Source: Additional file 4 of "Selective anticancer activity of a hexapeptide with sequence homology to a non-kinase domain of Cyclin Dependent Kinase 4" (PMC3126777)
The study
The authors make small peptides containing PRGPRP, a six-amino-acid sequence from an outer loop of the cell-cycle kinase Cdk4, and test what they do to human cancer cell lines and non-cancerous human cells in culture. THR53 is a cyclic peptide carrying this sequence.

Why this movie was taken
It is the no-peptide control in a set of four time-lapse movies (H460 lung cancer cells and MRC5-hTERT fibroblasts, each with 200 µM THR53 or without). It shows MRC5-hTERT cells, immortalised normal human fibroblasts, without THR53; control medium was Ham's F12 + 10% FCS. One panel, greyscale, bright on dark; no fluorescent marker is mentioned and the exact optical mode is not stated. Magnification ×40, no scale bar. Images every 20 min, played at 7 frames per second; the printed clock runs from 39 hr to 95 hr (its zero is not stated). The treatment is not printed in the frames; identification rests on the file number and caption.

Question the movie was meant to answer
How do untreated MRC5-hTERT cells look and behave over this period, as a baseline for THR53-treated cells?

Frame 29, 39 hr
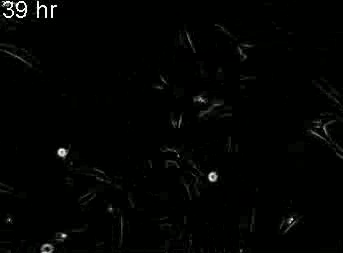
These are MRC5-hTERT cells, human lung fibroblasts in which added telomerase maintains the telomeres, so they keep dividing without the usual senescence limit. Such fibroblasts normally flatten on the dish through integrin adhesions, pull themselves into spindles with actin stress fibres, and crawl. Growth factors in serum induce cyclin D, which activates Cdk4; Cdk4 helps inactivate Rb and lets cells pass from G1 into S phase. To divide, a fibroblast loosens its adhesions, rounds up, splits and respreads. The study asks what a cyclic peptide carrying a Cdk4 loop sequence does to cells; this peptide-free culture shows what normal fibroblasts do anyway.

At 39 hr most visible cells are attached and elongated: only their edges show, as faint paired lines, probably because the flat cell bodies give little contrast. They point in various directions with dark space between them, which suggests a subconfluent culture, although very thin cells could be hidden there. Three compact, bright rings, two mid-field and one at the lower edge, are rounded cells, thick enough to stand out strongly. They may be in mitosis, but loosely attached or dying cells would look similar; division or respreading in later frames would settle it.

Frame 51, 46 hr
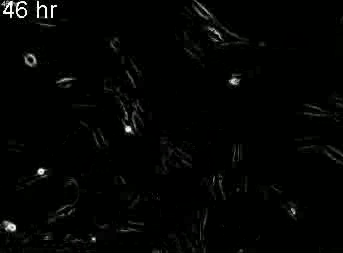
The fibroblasts keep crawling and go through short bouts of rounding, as an actively cycling culture should, and one of them probably divides. Above mid-field a cell rounds up by 40 hr, stays a sharp ring for about 40 minutes, and at 42 hr becomes two touching lobes, as expected when RhoA-driven actomyosin pinches the equator. One lobe stays bright and round for about another hour, then only flattened edges remain by 43–44 hr. The middle round cell seen at 39 hr flattens within about an hour without visible cleavage. In other cells, Cdk1 with cyclin B1 dismantles integrin adhesions at mitotic entry by triggering breakdown of kindlin [PMC9106588]; the same probably happens here while cortical tension rounds the cell. Toward the lower right, two rings at 42 hr open into separate edges by 44 hr, probably respreading.

New compact cells appear from 45 hr, including a touching pair at the lower left that may be dividing, so rounding is asynchronous. The long cell at the upper right reorients while its tapered tail draws in by about three round-cell widths between 42 and 46 hr, consistent with tail retraction; a round cell from the upper edge respreads alongside it.

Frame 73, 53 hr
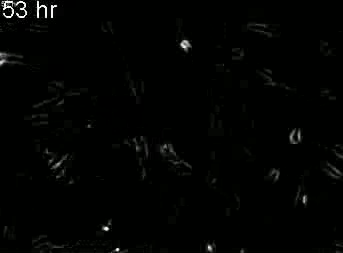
Fibroblasts keep dividing asynchronously, and one cell at the upper left shows the full cycle from spindle to two spread daughters. It is a spindle at about 46 hr, a ring 20 minutes later, and two touching lobes about an hour after that, as expected when RhoA-driven actomyosin closes the equator. The lobes are separate bodies 40 minutes later, and by 48 hr two short spindles lie side by side in its place. Regrowing integrin adhesions and Rac-driven protrusion probably power this fast flattening.

Toward the right edge another ring becomes two-lobed within 20 minutes at 49 hr, though only one round body is clear afterwards. In from the lower left, a ring at 52 hr draws out into two lobes and opens into several edges by 53 hr. The touching pair at the lower left gives way to flattened edges within an hour, which favours division over death.

Between divisions the cells crawl: those crowded together above mid-field have largely dispersed or thinned by 53 hr. Not every bright body is mitotic. One small spot at the lower right persists beside elongated edges for hours, perhaps debris or a dying cell riding on a fibroblast.

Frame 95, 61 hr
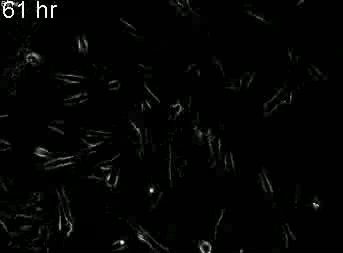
Fibroblasts keep cycling and respreading, with round-ups coming thickest at the lower left. A compact cell is there by 55 hr, several round cells lie close together at 58 hr, and mostly spindle edges are left by 61 hr. Above mid-field, the cell already bright at 53 hr flattens briefly, is a clean ring at 55 hr and breaks up at 56 hr, with flattened edges nearby at 57 hr. Another ring there, sharp from 58 hr, becomes two lobes at 59 hr. Twenty minutes later one bright lobe overlaps a fainter one, and then only thin edges remain, so this cell probably divides, with its daughters re-adhering at different speeds. A fresh ring at the lower edge by 61 hr keeps division asynchronous.

More spindles are visible than at 53 hr. Proliferation probably contributes, but many edges sharpen between 56 and 57 hr, too fast for growth alone, so focus or contrast probably changed.

Two small bright bodies never respread over eight hours. One drifts toward mid-field, perhaps carried by a crawling fibroblast; the lower-right one no longer has a distinct cell alongside, strengthening the reading of debris or a dying cell.

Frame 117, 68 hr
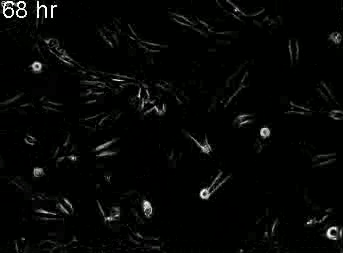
Several fibroblasts are now in the rounded phase together, and two neighbours at the left become two-lobed within 20 minutes of each other. One, a ring at 64 hr, is a tight figure-of-eight at 65 hr, as expected when RhoA-driven actomyosin pinches the equator, and loosens into spreading edges over the next hour. The other, compact at 64 hr, forms two touching lobes at 65 hr but looks like a single ring again 20 minutes later and stays round for about an hour before flattening. One daughter may lie over or flatten beneath the other, or the furrow may not have completed. At the right edge, a paired bright body at 65 hr likewise becomes one round body until 67 hr, then flattened edges, so division there is unproven.

At least five compact cells are scattered across the field at 68 hr, more than at 61 hr. Continued proliferation may explain this, though chance clustering, cells crawling into view or some detachment could contribute.

From 63 hr, fibroblasts at the upper left line up into a long stream reaching mid-field, probably through contact guidance as density rises. The small lower-right body still has not respread; elongated edges lie beside it again, so it may be debris near a living cell.

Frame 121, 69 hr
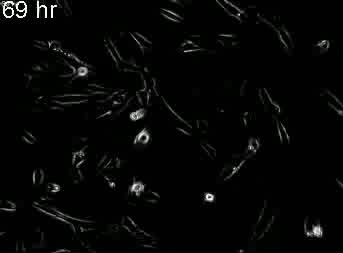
The fibroblasts move into and out of the round phase within about 80 minutes, showing how short it can be. Just below the mid-field crowd a sharp ring forms and is replaced by two touching lobes, best read as cytokinesis, with anaphase and actomyosin furrowing probably falling between views. Beneath it a new compact cell still has pointed corners, as expected of a fibroblast pulling in its attachments. Another rounds up within the upper-left stream, while the upper-left and lower-right rings seen at 68 hr flatten within about 20 minutes. Residual adhesions and retraction fibres may speed such respreading, but distinct daughters are not resolved.

Two bodies do not fit so neatly. The round one below mid-field loses the spindle edges beside it, probably as a neighbour crawls off, and stays compact. The lower, ragged oval neither cleaves nor flattens; slow mitosis, detachment or death are all possible.

The long stream seen at 68 hr has largely broken up, so that alignment was transient.

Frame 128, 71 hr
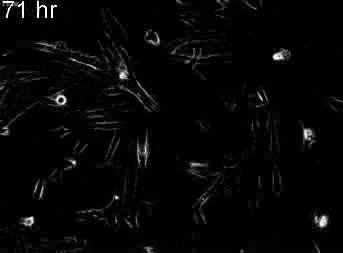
The fibroblasts keep dividing, and two doubtful cells now look alive. The ragged oval, compact since about 67 hr, opens within about 40 minutes into parallel spindle edges: one flattened cell or two aligned daughters. This argues against death; a slow mitosis or weak adhesion is possible. The round body below mid-field gives way to elongated edges, which also suggests respreading.

Near the upper edge a ring becomes two lobes within 20 minutes and then thins, as expected of furrowing and renewed adhesion. The earlier two-lobed cell below the mid-field crowd spreads unevenly: one part elongates along a neighbour while the other is still round.

A touching pair is not always a division. At the upper right, a compact cell drifts against a separate, textured body, so pairs not seen to form from one ring stay uncertain. That cell stays compact for about two hours, perhaps delayed in mitosis or loosely attached. Fresh compact cells at the left and right show that rounding remains asynchronous.

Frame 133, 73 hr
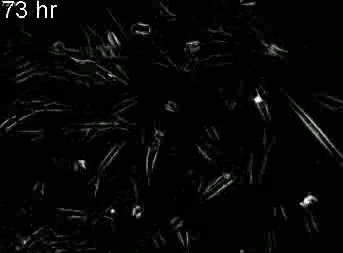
The fibroblasts are mostly leaving the round phase and rebuilding spindle shape. At the right, a compact cell becomes a narrow streak within 20 minutes, then stretches into a very long spindle over about the next hour. That suggests new adhesions form first and Rac-driven protrusion, with microtubule support, then extends the cell; no sister can be traced.

The doubtful cell at the upper right finally sends out radiating extensions after remaining compact for more than two hours. It was therefore probably alive and adherent, though no cleavage is resolved.

Rounding continues meanwhile. Near the upper edge a cell becomes a sharp ring and loosens into flattened edges within about an hour. Right of mid-field another rounds up from a spindle, and its ring gives way to an irregular bright body, perhaps early division.

At the lower right, a two-part bright body shifts and becomes curved without flattening. It may be late-spreading daughters or a detaching cell.

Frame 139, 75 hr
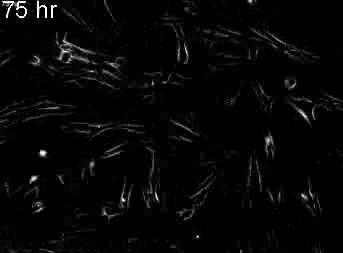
The fibroblasts show how quickly they can abandon a stretched shape. At the right, the very long spindle disappears within about 20 minutes and a bright, pointed body sits near its upper end, best read as the far end releasing its adhesions and myosin II tension recoiling the cell, although a swap with a neighbour is possible. That body stays compact for about an hour, then opens into separate edges by 75 hr. A ring lies just above it, but I cannot tell whether it is a daughter.

Respreading continues elsewhere. The irregular cell right of mid-field rounds for about 40 minutes, then gives way to thin, branching edges within 20, with no cleavage visible. The curved body at the lower right dims and gains spindle edges, favouring late spreading over detachment. The slow cell at the upper right apparently extends into a long spindle, supporting its viability.

Fresh compact cells at the lower left and a ring in the realigned upper-left group keep rounding asynchronous.

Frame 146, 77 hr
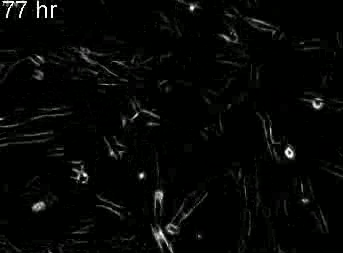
Fibroblasts now switch between round and spread forms so quickly that rounding alone looks a weaker sign of mitosis than earlier notes implied. Left of mid-field, a compact cell opens into paired edges within about 20 minutes and lengthens into a spindle over the next hour. At 77 hr a bright, branched body lies there instead, perhaps the same cell recoiling under myosin II tension, though a crossing neighbour could look alike.

At the lower left, separated edges give way to a ring within about 40 minutes, which then lengthens into an oval with a hint of two parts. Anaphase elongation is plausible, but no clear furrow shows. Nearer mid-field, another ring lasts about 40 minutes before branching edges replace it, fitting rapid re-adhesion.

Between these cells, a spindle crawls upward with a small bright body moving along with it, supporting carriage by a fibroblast. Two fresh rings at the right appear within 20 minutes, so rounding remains asynchronous.

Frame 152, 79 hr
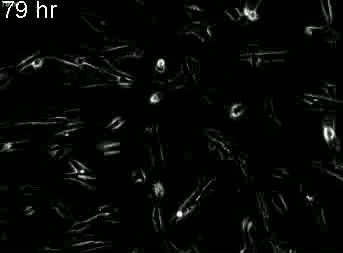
The fibroblasts stay busy rounding and respreading, and one shows a sequence that fits division. At the upper right, a ring becomes two unequal lobes within about 40 minutes, then opens into parallel, flattened edges over about the next hour, as expected if daughters rebuild integrin adhesions after furrowing. At the lower left, a branched cell rounds into two stacked lobes within 20 minutes, then spreads into radiating edges, so it is either a division or two cells in contact.

At the right, round and stretched forms alternate nearly every 20 minutes as they shift toward the field's edge. That is too fast for repeated mitoses; different cells crawling through, or one cell recoiling under myosin II tension, are more likely.

The lower-left oval dwindles to a small body without visible daughters, so the suggested anaphase is not supported. Above mid-field, a ring persists for about 80 minutes and a second compact cell joins it, while fresh rings elsewhere keep rounding asynchronous.

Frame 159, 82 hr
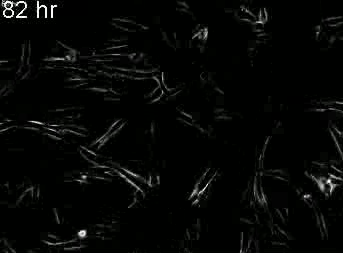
The fibroblasts mostly leave the round phase, so spread spindles and branched cells dominate by 82 hr. Above mid-field, the persistent compact pair gives way to branching edges within about an hour, the upper member shrinking to a bright spot first; this suggests respreading, but daughters cannot be counted. The ring at the right edge elongates and opens into parallel edges within about 40 minutes, while the one right of mid-field fades over two hours without a clear spindle.

Spreading rates differ. Left of mid-field, a short cell changes little for about 40 minutes, then extends into a straight spindle, probably as new integrin adhesions let Rac-driven protrusion take hold.

The bright body at one spindle's tip vanishes while the spindle remains, favouring debris or a separate cell rather than part of that fibroblast. A cell in the upper-left stream rounds for about 20–40 minutes and flattens again, and a fresh ring at the lower left shows rounding has not stopped.

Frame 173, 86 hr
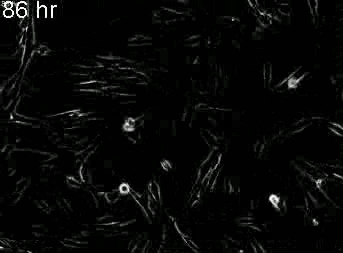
The fibroblasts start a new round of asynchronous rounding, and one shows how a leading edge forms. On the right, a bright, compact body set into a spindle at 83 hr gives way by 84 hr to a long cell with a forked lower end. That end widens over about two hours into what looks like a broad lamella, probably spread by Rac and Arp2/3-driven actin branching. It then narrows to a short, pinched spindle, and a compact body lies just beyond 20 minutes later, probably the same cell rounding up.

Near the upper edge, a branched cell becomes a ring, then a two-part body, and leaves two flattened edges by 84 hr, which fits division without proving it. Below mid-field, another ring also loosens and fades within about two hours.

At 86 hr, a U-shaped cell tip left of mid-field becomes a ring within 20 minutes and a two-part bright body after 20 more, while an outlined oval below it becomes a sharp ring. At the upper right a body compact from 83 hr is replaced around 85 hr by a long spindle with a bright end, then is compact again: rapid spreading and recoil, or a round cell overlying a crawling neighbour. Along the left edge, long cells align into a new stream.

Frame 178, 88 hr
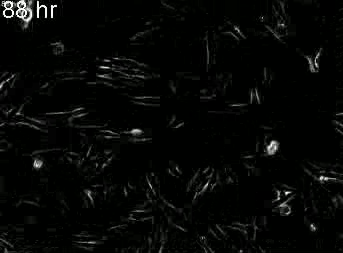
The fibroblasts keep cycling through round and spread shapes, and one gives another good candidate for division. At the lower right, a compact cell becomes two touching lobes within about 20 minutes, as expected after actomyosin furrowing. Only one ring is clear 20 minutes later, so a sister may have flattened or slipped beneath it; by 88 hr branching edges and a small oval lie there, fitting uneven respreading. Right of mid-field, a fresh ring becomes an irregular, possibly two-lobed body within 20 minutes, perhaps starting cleavage.

The two-part body left of mid-field contracts to a single ring, then draws out into a short, tailed spindle by 88 hr, so its earlier appearance was not clear evidence of division. The sharp ring below it flattens much faster, within about 20 minutes, probably along remaining adhesions.

At the upper right, the drifting compact cell opens into a fork, supporting viability. The left-edge stream breaks up, and a bright round body replaces its upper spindle within 20 minutes, probably as that cell rounds up.

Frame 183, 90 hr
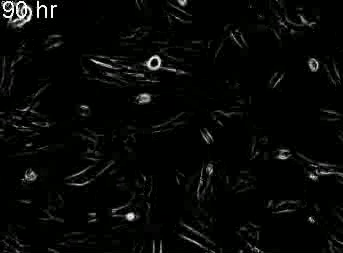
Fibroblasts show both halves of the adhesion cycle here, and the stream above mid-field catches rounding in progress. A cell there arches into an outline with pointed corners, still held at a few adhesions, and is a sharp ring 20 minutes later. Cortical actomyosin tension probably pulls it in as the adhesions let go; entry into mitosis is likely but unproven.

Left of mid-field, a narrow spindle widens within about 40 minutes into a broad, curved cell, consistent with Rac-driven lamellar spreading.

At the upper right, the forked cell withdraws its arms and stays compact from about 89 hr. It is probably weakly attached, which makes the earlier suggestion of slow mitosis less likely. The irregular body right of mid-field opens into edges with a small bright spot, and two bodies appear only briefly, so cleavage remains unconfirmed. At the lower right, branching edges become one broad, flattened outline, which fits respreading, though two daughters cannot be traced.

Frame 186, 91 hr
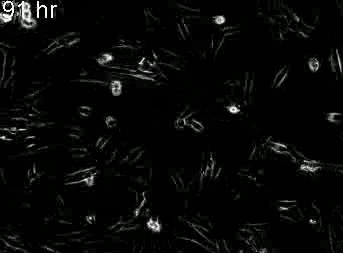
The fibroblast that rounded up in the stream above mid-field now divides, giving one of the movie's clearest cleavages and settling that its rounding was mitotic. Within 20 minutes its ring becomes a tight figure-of-eight, as expected when RhoA-driven actomyosin closes the equator; the daughters broaden into an arched mass 20 minutes later and spread into angular edges by 91 hr. Re-adhesion is therefore fast here, probably helped by integrin contacts kept during mitosis, although two separate daughters cannot be traced among their neighbours.

Just below the stream, a compact cell apparently drifts, sharpens into a ring for about 40 minutes, then shows two stacked lobes at 91 hr, probably another cleavage. Near the lower edge, a ring also turns two-part and then ragged, a weaker candidate.

New rounding continues: a forked cell near the upper edge pulls into a ring, and another ring appears right of mid-field. The upper-right compact cell still does not spread.

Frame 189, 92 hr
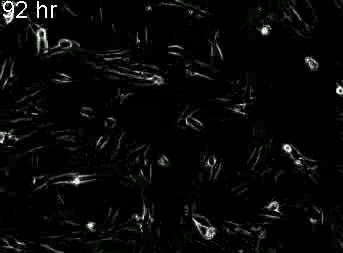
Fibroblasts that looked to be cleaving now spread again, while neighbours quickly pull in. The stacked lobes below the stream open into two parallel edges within 20 minutes and fade to thin branching ones by 92 hr, which supports division with rapid re-adhesion, though daughters cannot be followed. Near the lower edge, the ragged two-part cell also ends as branching edges, so it was alive. At the upper left, a two-lobed body becomes one elongated outline, then opens with fine extensions, so its lobes alone do not show division.

Rounding is just as quick: on the right, a stretched cell gives way to a ring within 20 minutes, and at the upper right a spindle probably does the same before drifting. Along the lower edge, a new ring carries a tapered tail by 92 hr, as expected if cortical actomyosin rounds the body while one adhesion holds; a spreading cell could look similar. The upper-right compact cell still does not spread.

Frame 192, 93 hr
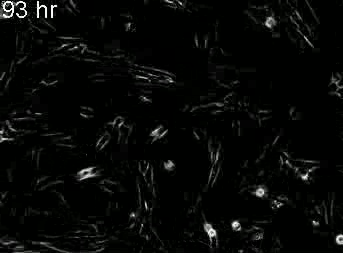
Fibroblasts again pass both ways between round and spread forms, and the tailed cell at the lower edge now looks like a cell dividing while still tethered. Its body tightens over about 40 minutes as the tail thins to a strand, then shows two stacked bright lobes. That favours rounding over spreading in the earlier view and fits RhoA-driven furrowing, with the strand probably a retraction fibre, although a neighbour in contact is possible. A new ring appears beside it within 20 minutes.

The upper-right cell, compact since 89 hr, is gone from its place within 20 minutes of the previous view. A larger bright body lies nearby at the edge, so it may have drifted onto a neighbour rather than flattened; its fate is unresolved.

Respreading is equally quick. Below mid-field, a small oval cell gives way to a long spindle within 20 minutes and keeps that form, while bodies at the right and right edge open into branching edges. Upper-left cells flatten into a re-forming stream.

At the left, a spindle shortens into a bright oval, probably by myosin II contraction. At the lower right, a compact cell's place is taken by a granular body with a ring nearby: uneven division, a dying cell and a newcomer are all possible.

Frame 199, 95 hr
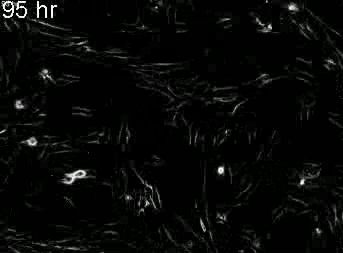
The fibroblast at the left that had shortened into an oval now goes through a complete rounding-to-cleavage sequence, so its earlier shortening is best read as mitotic entry rather than simple contraction. It becomes a sharp ring within about 40 minutes and stays round for about an hour. The ring then distorts, and 20 minutes later it is an elongated figure-of-eight. The round phase probably covers spindle assembly and chromosome alignment, with anaphase and RhoA-driven furrowing following quickly; the dividing cell at the upper left at 46–47 hr also stayed round for about an hour.

The tailed cell at the lower edge returns to a single ring within 20 minutes and is apparently a slender spindle by 94 hr, which weakens the earlier reading of division. The ring beside it flattens into branching edges.

At the upper left, one new ring loosens into an angular, branched cell within about 40 minutes, while others round up nearby. Long cells now align from there past mid-field. Untreated fibroblasts thus still round, divide and respread at the end.

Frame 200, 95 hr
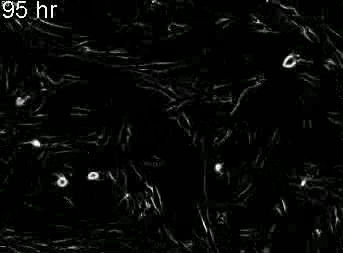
The dividing fibroblast at the left completes its separation into two cells, so this rounding was mitotic, as it was for the upper-left cell that divided at 47–48 hr. About 20 minutes after the figure-of-eight, two distinct small rings lie along the same axis, about three cell widths apart with dark space between them. RhoA-driven furrowing has evidently finished, and the daughters have probably been pushed or pulled apart by cortical tension and early traction on residual adhesions. A thin midbody bridge could remain unseen, so final abscission is not shown, and neither daughter has yet respread.

Elsewhere the usual asynchrony continues. The branched cell at the upper left opens into thin edges as it flattens, while the tailed ring below it condenses into a bright body still held by its tail. A large ring with a trailing strand appears at the upper right, probably a newly rounded cell. Right of mid-field, a short curved cell apparently lengthens into a long spindle. Without peptide, these fibroblasts are still dividing and moving at the end.

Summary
Untreated MRC5-hTERT fibroblasts crawl as flat spindles held by integrin adhesions, then probably loosen those adhesions and round up under cortical actomyosin tension. Some of the rounded cells divide, and many spread again. At 39 hr the visible cells are sparse, with only three clear rings. Rounding recurs asynchronously throughout, with several cells round together at 68–69 hr. The most complete division runs from 46 to 48 hr at the upper left: a spindle rounds, becomes two-lobed about an hour later, separates, and two short spindles lie in its place. Another ends the movie: a left-hand cell stays round for about an hour, becomes a figure-of-eight and is two separate rings at 95 hr. Other cleavage candidates come at 42, 59, 65, 69 and 90–91 hr. Respreading often takes only 20–40 minutes, probably through residual adhesions and Rac-driven protrusion. Some rounded cells respread without visible cleavage, and some two-lobed cells look single again 20 minutes later, so neither shape alone proves division. The area of visible cell edges rises three- to fourfold from 39 to 95 hr, and long cells align into streams. Proliferation probably contributes, though contrast and focus also affect what shows.

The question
Partly. The movie shows clearly how untreated cells look and behave: most are attached, motile spindles, with scattered cells rounding briefly and respreading throughout. The 47–48 hr frames show one cell giving two spread daughters, and the last frames at 95 hr show a completed separation and a still-active population. No widespread detachment or death appears, although a lumpy body that stays compact from about 32 to 37 hr, before the first note, and a few small bright bodies that never spread could be dying cells or debris. The movie does not give division, death or growth rates, because faint cells crawl, cross and cannot be traced reliably. The treated fibroblast movie shows a similar spindle–ring–cleavage–respreading sequence, but its field looks different in cell size and contrast, so counts cannot be compared directly to judge THR53.

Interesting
Several compact cells stay unspread for two hours or more, notably below mid-field at 67–71 hr and at the upper right around 69–73 and 89–92 hr. The first two then extend; the last leaves its place without a clear outcome. This could mean slow mitosis or weak adhesion. I am fairly sure of the delay but unsure of its cause; H2B-GFP with a focal adhesion marker would separate the two.

Stretched cells sometimes give way to compact bodies within about 20 minutes, as at 73–75 hr, and then spread again. This suggests adhesion release and myosin II recoil outside mitosis; in other work, partial loss of adhesion alone can make interphase cells round by actomyosin remodelling [PMC10165398]. Confidence is low to moderate, since neighbours may swap places; membrane-labelled single cells imaged every minute, with and without blebbistatin, would test it.

Streams form, break up and re-form: the upper-left stream is aligned at 65–66 hr, largely lost at 69–70 hr and aligned again by 72 hr, and others come and go at 86–88 and 95 hr. Rounding cells may disrupt alignment as contact guidance rebuilds it. The transience is fairly clear, the cause a guess; measuring orientational order at different densities, with division blocked, would test it.

